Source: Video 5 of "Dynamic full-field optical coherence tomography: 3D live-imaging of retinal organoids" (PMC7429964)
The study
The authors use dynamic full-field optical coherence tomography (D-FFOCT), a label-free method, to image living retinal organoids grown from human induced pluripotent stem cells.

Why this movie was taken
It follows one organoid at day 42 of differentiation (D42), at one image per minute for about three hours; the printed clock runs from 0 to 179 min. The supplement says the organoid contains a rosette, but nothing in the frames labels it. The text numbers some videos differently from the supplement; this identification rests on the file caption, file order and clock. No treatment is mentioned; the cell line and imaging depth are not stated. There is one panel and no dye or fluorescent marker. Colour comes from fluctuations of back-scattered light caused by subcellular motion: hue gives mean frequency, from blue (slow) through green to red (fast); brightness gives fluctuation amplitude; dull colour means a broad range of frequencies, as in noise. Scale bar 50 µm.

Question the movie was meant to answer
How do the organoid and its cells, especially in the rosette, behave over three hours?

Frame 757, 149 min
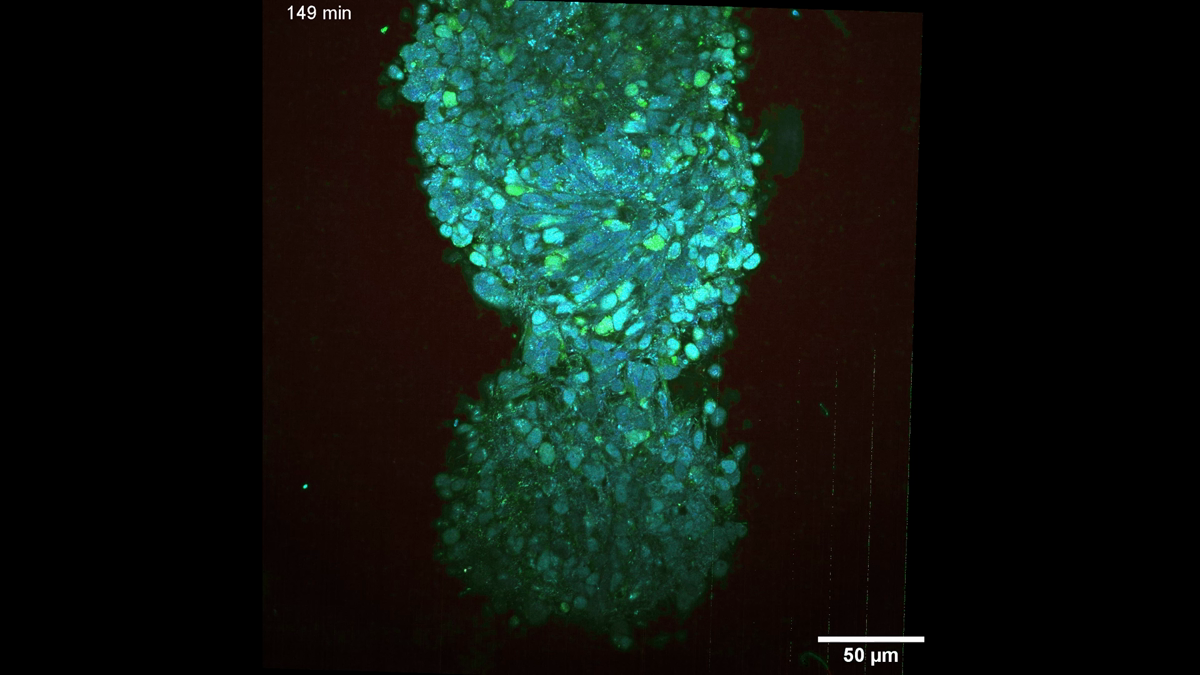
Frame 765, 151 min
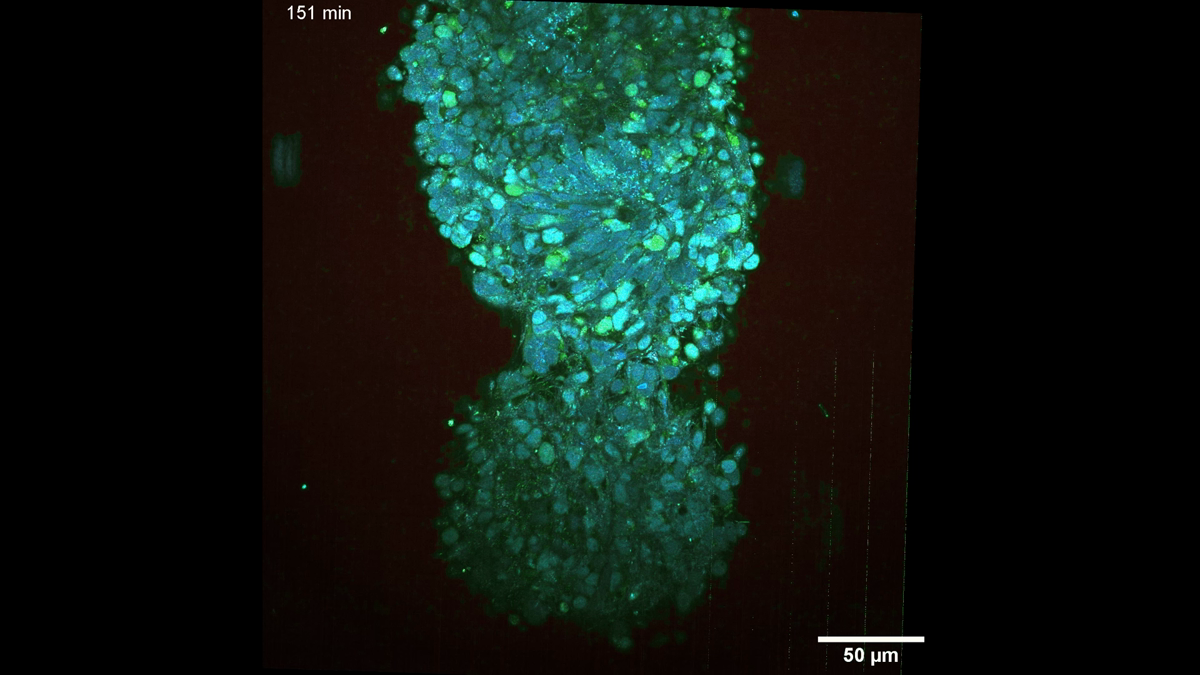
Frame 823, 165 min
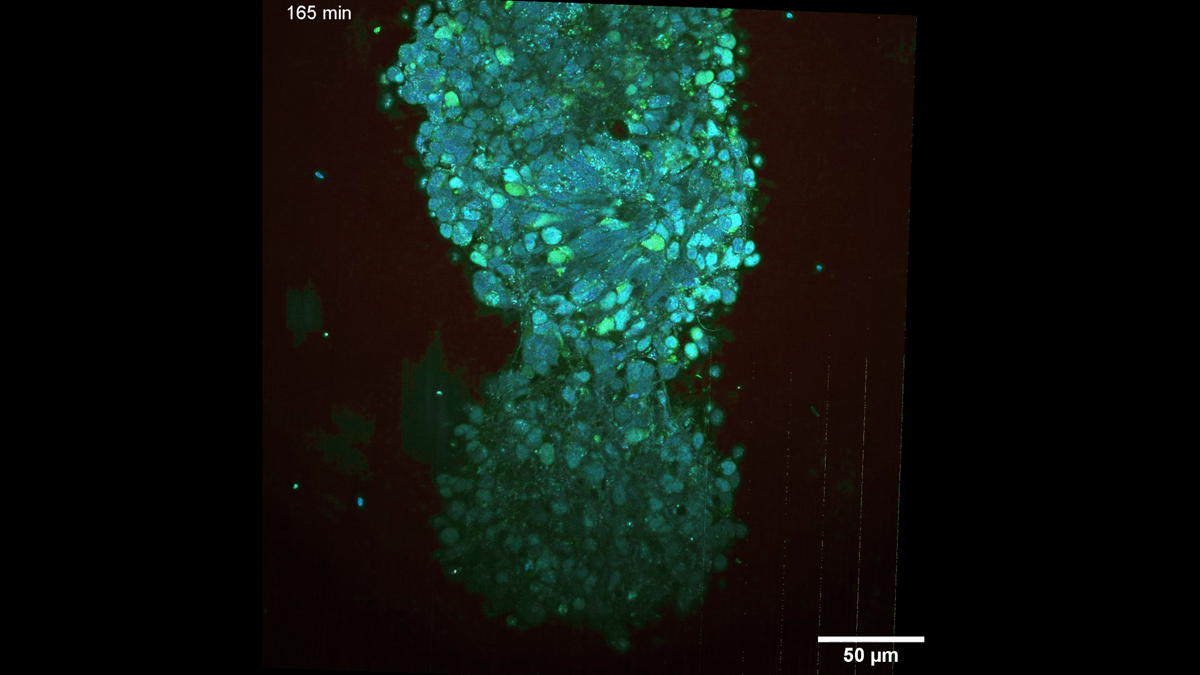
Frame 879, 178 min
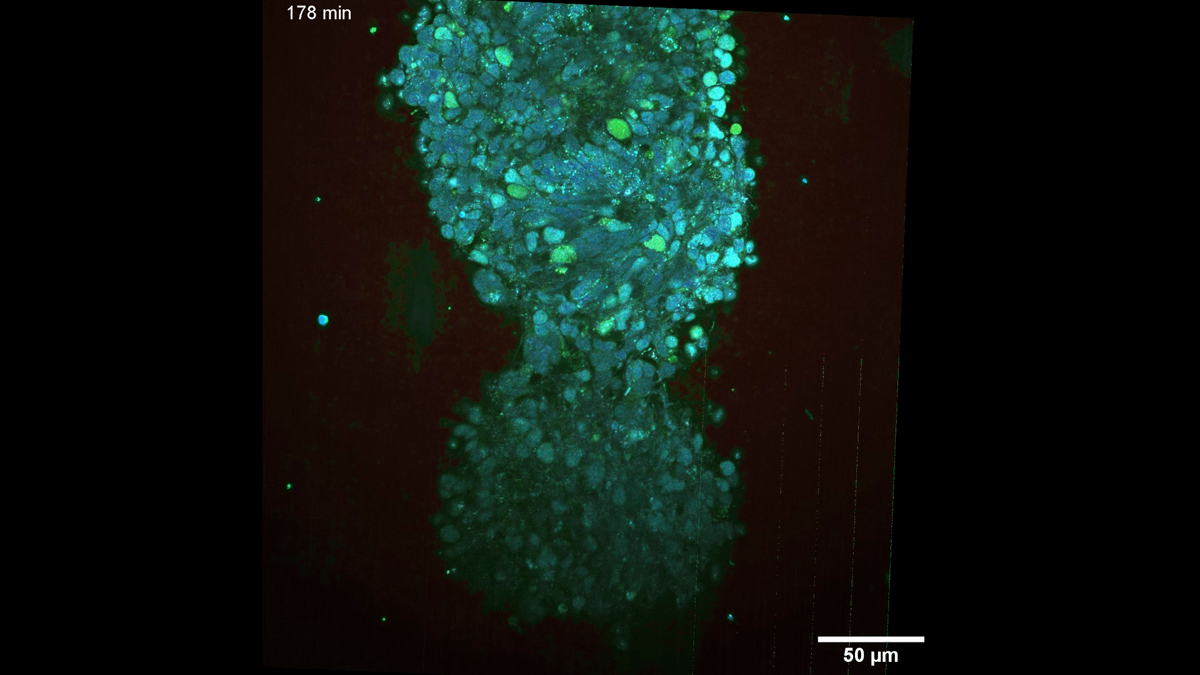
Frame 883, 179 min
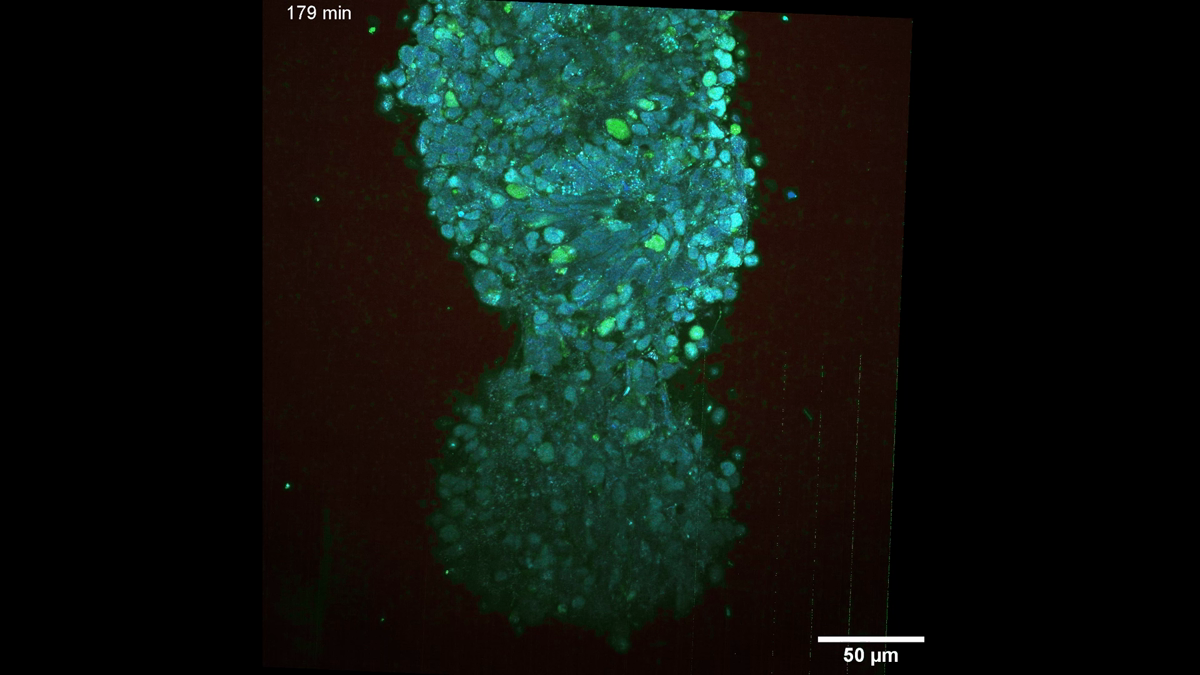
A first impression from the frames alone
A cell-sized cavity opens within a minute and is then filled by a fast-fluctuating oval body, with a crescent of empty space left between. Seen: the cavity is absent at 158 min and distinct at 159 min. It stays dark until a body appears against one side at about 167 min. By 173 min the body sits off-centre with a dark crescent beside it, and by 178-179 min it is a smooth oval filling nearly all the space. The neighbours barely move. Inference: an off-centre body with a crescent gap resembles a cell inside a vacuole (entosis or engulfment). It could also be a dying cell swelling in its own lacuna, or a cell migrating into the plane. Abrupt opening and slow filling are two different speeds, which one smooth focus drift does not easily explain.

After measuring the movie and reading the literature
A dark pocket pops open, then fills
In one spot of one living human retinal organoid, a dark pocket about the size of a cell appeared within about one minute, and over the next 20 minutes it was filled from one side by a fast-flickering body that took on the pocket's own shape.

One event, in one organoid, is the whole basis here. The data that would name it (depth, membrane, viability) do not exist in this movie, so its cause is untested.

What is seen is firm. The organoid is packed neural tissue in which brightness means moving cell contents. Just outside the rosette a spot that looked like ordinary tissue for an hour becomes, between 158 and 159 min, a dark oval. It is about 60 µm² at 160-162 min and about 71 µm² by 166 min. A faint body then appears against one side, and by 179 min a bright, fast-fluctuating oval of about 75 µm² occupies the same outline (overlap 0.84).

Could the instrument fake this? The paper reports drift and stepwise refocusing, and the minute of opening has an odd colour frame. But the hole persists in the next 9 images, and the surrounding tissue changes no more than in ordinary steps. That rules out a large jump. It does not rule out a shift of up to 1 µm, since some 1 µm steps in another organoid's depth stack look as similar.

Neighbours move outward by about 0.2 µm as the hole opens, more than in any of 130 overlapping earlier windows or 64 other centres. Compared with a hole painted in without motion, the real push exceeds all 15 controls close to the hole, but not farther out, and one of four quadrants does not move. I treat it as suggestive of inflation.

My leading reading, at about 0.40, is a large clear bleb or blister later occupied by cytoplasm or a cell body. Blebs grow within tens of seconds and some persist; large persisting blebs also mark lytic death. The size and the 8-minute delay before filling are unusual for a bleb. The main rival, about 0.30, is a cavity and a rounded cell moving into the 1.7 µm section; tissue changed more than usual in the last half hour. Entosis fits poorly: the cavity precedes the body, whereas the described inner cell starts in close contact and shrinks over hours. Death as described with this method runs bright then dark, the reverse.

The source paper does not mention it in the text, figures and supplement seen. No match was found in Videos 2 and 3 among 8 candidates viewed, with 80 Video 2 candidates unviewed. Observation confirmed; interpretation open. A fast z-stack with membrane label and viability dye would separate bleb, lumen and incoming cell.

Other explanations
1. Slow axial or local tissue motion shows first a cavity and then a rounded body in the plane (about 0.30). FOR: larger tissue change in the last 20-30 min; a shift up to 1 µm at opening is compatible with the depth-stack range; drift about 5 µm/h with plane relocking; a growing, brightening disc looks like a cap entering focus. AGAINST: the opening step is ordinary for surrounding tissue; a spherical body reaching 75 µm² in about 11 min would need roughly 27 µm/h (inference; a flat-topped body needs less); it ends on the cavity outline. A cell moving along z by its own motion is not excluded.
2. A cell dies or goes silent in place, then something replaces it (about 0.13). FOR: EthD-1-positive dead cells are dark (Fig. 3a-d). AGAINST: dying cells are described as fast and bright before they go dark (PMC9187748), the opposite order; no discrete cell of this outline is evident beforehand; signal loss alone predicts no push, though that evidence is only suggestive.
3. Mitotic rounding, or a fluid microlumen that a neighbour enters (about 0.08). Mitotic cells are large and spherical near the lumen; no dark-cavity stage is described in the passages read. Not tested here.
4. Entosis or engulfment (about 0.05). FOR: body with a crescent gap. AGAINST: the cavity comes first; in the opened entosis paper the inner cell first fits its vacuole and then shrinks, over hours.
5. Display or processing artefact (about 0.02). Frame 799 is an outlier, but the hole persists in the next 9 minute images.

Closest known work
Nearest opened: PMC9337749 (passages): blebs inflate in tens of seconds with actin-free cytoplasm; some large ones persist. Same: abrupt growth. Left as new: a cell-sized dark space in packed tissue, filled only after 8 min by a bounded bright body.
PMC6994697 (passages): label-free lytic death with large persisting blebs and swelling; drug-treated adherent lines; no dark-then-filled sequence in passages read.
PMC9187748 (passages): same technique; dying cells fast and bright, dead cells dark; opposite order.
PMC10539404 (passages): D-FFOCT of retinal organoids, mitosis over 16 min, speckled dying cells; no cavity event in passages read.
PMC5624876 (passages): entosis stages of hours; inner cell first in close contact, then shrinks.
PMC12384366 (passages): FF-OCT of HeLa apoptosis and necrosis, images 20 min apart; rupture and leakage, no refilled cavity.
PMC6391022 (search abstract only, not opened): zebrafish germ-cell blebs fill with cytoplasm as they inflate; here filling lags.

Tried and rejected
A large plane-relock jump at opening: rejected; a shift of up to about 1 µm: not rejected. Outlier frame 799: real, but does not explain the cavity. Signal loss without motion: disfavoured by the inner two rings only. In-plane displacement of the full cavity area: rejected, would give about 1.4 px against 0.46. Match in Videos 2 and 3: none in events viewed, but 80 of 86 Video 2 candidates not viewed. Greenness threshold and half-maximum mask include neighbouring tissue before about frame 849, so early body areas are not used. A blue tint at the site at 158 min is not claimed as a precursor, since similar tint occurs at frame 773.

